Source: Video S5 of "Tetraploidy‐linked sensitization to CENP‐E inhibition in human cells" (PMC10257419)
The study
The authors compare how human cells with different numbers of chromosome sets respond to anti-mitotic compounds, including inhibitors of CENP-E, a mitotic kinesin motor that transports chromosomes along spindle microtubules.

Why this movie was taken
It belongs to an experiment with PCEI-HU, a CENP-E inhibitor switched by light. Live tetraploid HAP1 cells were given PCEI-HU (0.5 µM) in its non-inhibitory state, with MG132 to block anaphase onset and SiR-DNA, a far-red DNA stain shown here in greyscale. After 2 h in the dark, imaging began. A magenta box at top right marks frames with the inhibitor in its non-inhibitory state (PSS 365 nm); a cyan box marks the inhibitory state (PSS 505 nm). The 505 nm light was given between frames 3 and 4, before chromosome alignment was complete. Single panel, 25 frames, played at 900× real time; no clock is printed. Methods put the light at 15 min into imaging, suggesting roughly 5 min per frame (not stated). Scale bar 10 µm.

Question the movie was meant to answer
How do the chromosomes arrange and move over time when the inhibitor is switched at this stage?

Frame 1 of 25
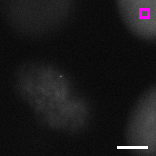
The dividing cell must gather twice the usual set of chromosomes for haploid-derived HAP1's diploid form, since this tetraploid carries four sets, onto one plate midway between the spindle poles. Kinetochores capture spindle microtubules, and in the usual model for other human cells dynein draws peripheral chromosomes poleward before CENP-E, a plus-end-directed kinesin at the kinetochore, carries them to the equator (PMC5372006). Newer work instead has CENP-E start that journey by helping end-on attachments form (PMC12540835). PCEI-HU lets the authors stop that motor with light partway through, asking whether chromosomes still travelling can finish without it. MG132 blocks the proteasome, so cyclin B and securin persist and anaphase cannot begin; failure to align cannot then be cut short by mitotic exit.

The inhibitor is now non-inhibitory, so CENP-E should be free to work, but this frame does not yet show it acting. SiR-DNA labels a large, notched chromatin mass, about 25–28 µm long, that is faintly mottled, with no separate chromosomes or plate. It is most likely an interphase nucleus or one just starting to condense in prophase, although blur from a different focal plane could hide condensed chromosomes. The neighbours' smooth, rounded DNA fits interphase nuclei out of focus. The DNA stain does not show spindle, kinetochores or envelope, so their state has to be inferred from how the chromosomes behave next.

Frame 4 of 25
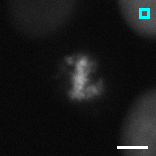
The cell has entered prometaphase and gathered most of its chromosomes into a plate. Over three intervals, about 15 min if frames are 5 min apart, the diffuse chromatin condenses into irregular clumps, then an oblique band, and finally a compact bar about 14 µm long. Getting this far this fast means the first frame was more likely late prophase than interphase. The envelope has presumably broken down, letting a bipolar spindle form across the plate. The change in band angle probably reflects spindle rotation.

Most of this gathering came before the 505 nm light, while CENP-E was free to act. The last sharpening spans the switch, so it cannot be credited to CENP-E alone; in other cells, chromokinesins and kinetochore microtubules attached end-on also centre chromosomes.

Alignment is incomplete: chromosome clusters lie off the plate on both sides, roughly 4–5 µm from its axis, probably toward the poles. With CENP-E now expected to be inhibited, these are the chromosomes most likely to be stranded, but one frame cannot show whether they have stalled.

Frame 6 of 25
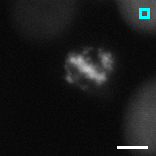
The cell now holds two chromosome populations on its spindle: most keep a dense plate, while a minority sit apart on both sides, probably around the poles. Plate and clusters turn together by roughly 60°, about 25° and then 35°, and each main cluster stays on its own side, which supports the earlier idea that the spindle (or the whole cell) is rotating.

In the plate's frame of reference, the clusters do not move inward. They go from about 4–5 to nearly 6 µm from its axis, and the larger one, which had adjoined the plate's end, is now separated by a gap. The share of chromatin lying off the plate does not fall either; it goes from about a quarter to about a third, though overlap with the plate makes this rough. Small outward shifts could partly reflect spindle tilt. Dynein pulling poleward without opposition from CENP-E would fit, but poles and motors are unlabelled.

The plate meanwhile persists and narrows slightly, from about 4.5 to 4 µm, suggesting that already bi-oriented chromosomes, held by end-on microtubules, depend less on CENP-E. Two intervals cannot yet establish a lasting stall.

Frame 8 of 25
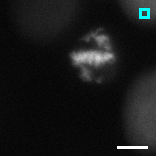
The off-plate chromosomes still have not congressed about 20 min after the switch, if frames are 5 min apart, so a stall is more convincing now. Both groups stay on their own sides, centred roughly 5–6 µm from the plate axis, with some pieces farther out, and still hold about a third of the chromatin. The spindle (or whole cell) keeps rotating in the same direction, turning plate and clusters together by about 40°, mostly in the second interval. The spindle also shifts about 4 µm; one neighbouring nucleus slides a similar way while the other hardly moves.

The larger group opens from a compact rod into an arc with a limb reaching toward the plate's end. Chromosomes gathered around a pole by dynein, their arms pushed outward by polar ejection forces, could produce this shape, though the pole is unlabelled. Fainter chromatin also links the opposite group to the plate. These links could be individual chromosomes moving inward or overlap in projection.

The plate stays about 14 µm long and 4 µm wide, so chromosomes there are neither scattering nor packing much more tightly. Its persistence still argues that end-on attachments hold without CENP-E.

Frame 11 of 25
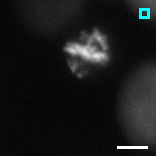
About 35 min after the switch, if frames are 5 min apart, the spindle still holds both populations without resolving them, which strengthens the case that CENP-E inhibition has stranded the off-plate chromosomes. Both groups remain centred about 5–6 µm from the plate axis, with their outermost chromatin 8–9 µm away. Dynein and the lack of a working plus-end motor would probably keep them near the poles.

The stranded chromosomes are not frozen, though. The larger group changes from an arc into an open loop by the last frame, with a second limb reaching the middle of the plate. A few chromosomes may be moving inward along kinetochore fibres, or arms may simply overlap in projection; no group has visibly joined the plate.

The plate stays about 14 µm long but becomes slightly kinked, so its chromosomes remain centred, though less evenly. Rotation reverses: after turning one way since the switch, the plate swings back roughly 20° in the first interval and then nearly stops. The spindle is therefore rocking rather than settling steadily into one orientation.

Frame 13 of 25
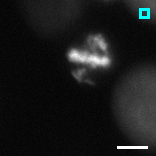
The spindle keeps its two populations apart for a further 10 min, about 45 min after the switch if frames are 5 min apart, so the stranded chromosomes still appear unable to congress without CENP-E. Both groups remain centred about 5–6 µm from the plate axis, with outermost chromatin at 8–9 µm.

The aligned chromosomes, by contrast, are recentred: the kinked plate becomes two offset blocks, then a nearly straight bar still about 14 µm long. Kinetochore microtubules attached end-on, helped by chromokinesins pushing on the arms, could correct the offset without CENP-E; a small change in spindle tilt could also straighten its projection.

The larger group's limb to mid-plate has faded, weakening the idea that it marked steady inward movement. Those chromosomes may have drawn back, left focus or, in a few cases, joined the plate. A small separate piece beside the loop also disappears, with its destination unclear. The spindle now shifts about 2 µm but barely rotates, and the plate does not split into two separating sets, as MG132 should ensure; individual sister chromatids are not resolved.

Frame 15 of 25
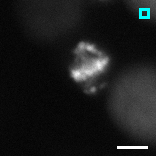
The spindle still cannot bring its stranded chromosomes to the equator, about 55 min after the switch if frames are 5 min apart, and aligned chromosomes may now be less tightly confined. The off-plate groups are centred about 6–7 µm from the plate axis, no nearer than before, as expected if dynein holds them near the poles while CENP-E is inactive.

The plate stays continuous and about 13–14 µm long. By the last frame, however, it broadens from about 4 to 5 µm, with diffuse chromatin on the larger group's side and a limb of that group meeting one plate end. This could mean chromosomes slipping from the plate, a few late ones congressing, or spindle tilt making the populations overlap; no individual chromosome can be followed to decide.

Tilt is plausible because the spindle (or whole cell) is turning again, by roughly 20° and then 15°, in the same direction as its first large turn after the switch, and shifts about 3 µm, mostly in the second interval. The near-stop before this was a pause within a back-and-forth movement.

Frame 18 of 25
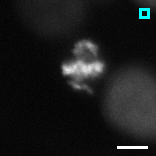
The spindle keeps its aligned chromosomes at the equator but still does not bring in the stranded ones, about 70 min after the switch if frames are 5 min apart. The groups remain roughly 6–7 µm from the plate axis, consistent with dynein holding them near the poles while CENP-E is inactive.

The limb that met the plate's end now stands apart from it, so that contact probably reflected overlap rather than completed congression. The plate widens further, to just over 5 µm, and briefly shows a dimmer centre between two brighter edges before becoming a more solid, slightly zigzag bar about 14 µm long and 4–4.5 µm wide. A disc- or ring-shaped plate seen at a tilt could look like this, making tilt likelier than chromosomes slipping away; in the paper's companion cell, switched after alignment, the plate repeatedly broadens as it tips toward face-on and then narrows again. Looser centring remains possible.

The spindle swings back roughly 20–25°, mostly in the second interval, then pauses. Meanwhile the larger group closes into a loop again and the smaller becomes an oblique strand. These chromosomes are still mobile around the probable poles, without net progress inward.

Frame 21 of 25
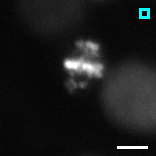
About 85 min after the switch, if frames are 5 min apart, the spindle still keeps most chromosomes at the equator while the stranded ones make no net progress inward. Both off-plate groups stay centred roughly 6–6.5 µm from the plate axis, so the block persists, as expected if they lack working CENP-E to carry them away from the poles.

These groups keep rearranging locally. The larger loop opens into two unequal clusters, and the smaller strand bends into a cup and then looks like two pieces. Faint chromatin stretches from the smaller group toward one plate end, but no chromosome can be seen to finish the trip; earlier links like this came and went.

The plate, about 13 µm long, narrows over most of its length in the last interval, with one end still spread toward the smaller group. Because the broadening partly reverses, progressive scattering of aligned chromosomes is less likely, and changing spindle tilt or recentring is favoured. The spindle turns only about 10–15°, mostly in the first interval.

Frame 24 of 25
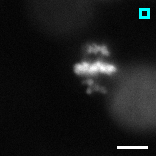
About 100 min after the switch, if frames are 5 min apart, the spindle still holds its aligned chromosomes at the equator and leaves the others stranded. Both off-plate groups remain centred about 6 µm from the plate axis and together still hold about a third of the chromatin, as expected without working CENP-E.

The larger group draws into a short arc with a clear gap to the plate. The smaller one changes from two pieces to a loose ring, with one piece briefly separate, then an X-like cluster. Its nearest chromatin is about 4 µm from the axis, so chromosomes shuffle locally, probably around the pole, without visibly arriving.

The plate's spread end is gathered in by the first interval, and its width then stays near 3.5–4 µm at 13–15 µm length. This supports recentring or changing tilt. Other work shows that prolonged arrest can pull sister chromatids apart and scatter the plate (cohesion fatigue); no such scattering is evident, but in CENP-E-inhibited HeLa cells it took 164 ± 50 min from envelope breakdown (PMC3149067), so it may simply be too early. The spindle turns back roughly 10–15° and shifts about 4 µm. One neighbouring nucleus moves almost as far and the other less than half as far, so this is partly cells moving together rather than the spindle alone.

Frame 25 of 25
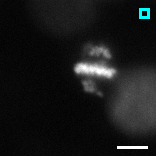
The spindle ends the movie with its chromosomes still divided between equator and probable poles, about 105 min after the switch if frames are 5 min apart. The plate becomes straighter and slightly narrower at about 13–14 µm long, turning less than 10°. Its chromosomes therefore remain centred, presumably by end-on kinetochore microtubules and chromokinesins, with no sign of anaphase or cohesion fatigue.

The larger stranded group keeps its arc about 6 µm from the plate axis. The smaller one folds from an X into a compact cluster with a tail pointing away from the plate, centred at 5–6 µm. Faint chromatin lies between arc and plate, but no arrival can be seen, and the off-plate share is still about a third.

Overall, inhibiting CENP-E before alignment was complete appears to have stranded late chromosomes while sparing most of those already aligned. Stranded may mean long delayed: in RPE-1 cells without CENP-E activity most polar chromosomes still aligned within 3 h (PMC12540835), beyond the end of this movie. Dynein's pull near the poles is a possible cause, not one the DNA stain reports. This single cell lacks an uninhibited comparison, so unusually slow congression cannot be excluded from this movie alone.

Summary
A tetraploid HAP1 cell builds a metaphase plate by two routes. Chromosomes lying between the poles attach end-on to both and are centred by kinetochore microtubules and chromokinesins; those near a pole usually depend on CENP-E, either to carry them to the equator against dynein (PMC5372006) or to start them off by promoting end-on attachment (PMC12540835). These roles come from other work; only DNA is labelled here.

Assuming 5 min per frame, chromatin spread over about 25–28 µm, probably in late prophase, condensed and mostly gathered into a plate about 14 µm long by 15 min (frame 4), largely before the 505 nm light. Clusters remained on both sides. By 25 min they lay about 5–6 µm from the plate axis and moved no closer. Until 120 min (frame 25), roughly 105 min after the switch, they reshuffled into loops, arcs and clusters without net congression, drifting out to 6–7 µm and back. Their share of the chromatin stayed near a third throughout. The plate bent, widened from about 4 to 5 µm and narrowed again but persisted, while the whole figure turned about 100° by frame 8 and then rocked back and forth. No anaphase occurred, as expected with MG132.

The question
After the switch, most chromosomes stay in a central plate while a minority remain in two groups on opposite sides, probably around the poles. The stranded chromosomes move locally but none visibly joins the plate. Frames 4–8 show the separation being established, and frames 13, 21 and 25 show it persisting.

The movie answers the descriptive question clearly for the groups, but not for individual chromosomes, which cannot be followed. Companion movies help with the cause. In Video S6 the same light was given after alignment, and the plate held for all remaining frames with no chromatin off it, so inhibiting CENP-E does not pull aligned chromosomes away. In Video S2 a DMSO-treated tetraploid aligned everything and divided, and in Video S4 GSK-923295 left a few chromosomes beside a plate. Together these fit CENP-E being needed to finish congression but not to maintain alignment. Each is one cell, and none is a cell caught before alignment, with MG132, and left unswitched, so slow congression or an effect of light or MG132 at this stage is not fully excluded. Stranding may also be delay: in RPE-1 cells most polar chromosomes align within 3 h without CENP-E activity (PMC12540835).

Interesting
1. The stranded share is large and uneven: roughly 20–25% of the chromatin on one side and 10–12% on the other, against only about 5% off the plate in the GSK-923295-treated tetraploid by a stricter measure that gives about 25% here. The nucleus may have been placed unevenly between the centrosomes at envelope breakdown, leaving more chromosomes behind one pole. The asymmetry is clear in this cell, though focus may exaggerate it; the cause is a guess, and the two movies differ in stain and imaging. Labelled centrosomes and kinetochores, imaged in 3D from prophase in many cells, would test it.

2. The larger group repeatedly forms arcs or loops with an open centre. Dynein might hold kinetochores near a pole while chromokinesins push the arms outward. I am moderately confident of the shape, less so of the mechanism. Imaging the poles, then depleting Kid and KIF4A, should show whether the opening collapses.

3. The spindle, or whole cell, rocks back and forth. Misaligned chromosomes can displace cortical LGN through kinetochore Plk1, and Ran-GTP clears LGN–NuMA near chromosomes (reviewed in PMC8047419). However, the fully aligned plate in Video S6 turns even more, by up to about 55° in one interval, and tips face-on, so polar chromosomes are not needed for this movement; prolonged arrest or a rounded, weakly anchored cell may be enough. Tracking spindle, cell outline and cortical NuMA in cells switched before or after full alignment would separate these.

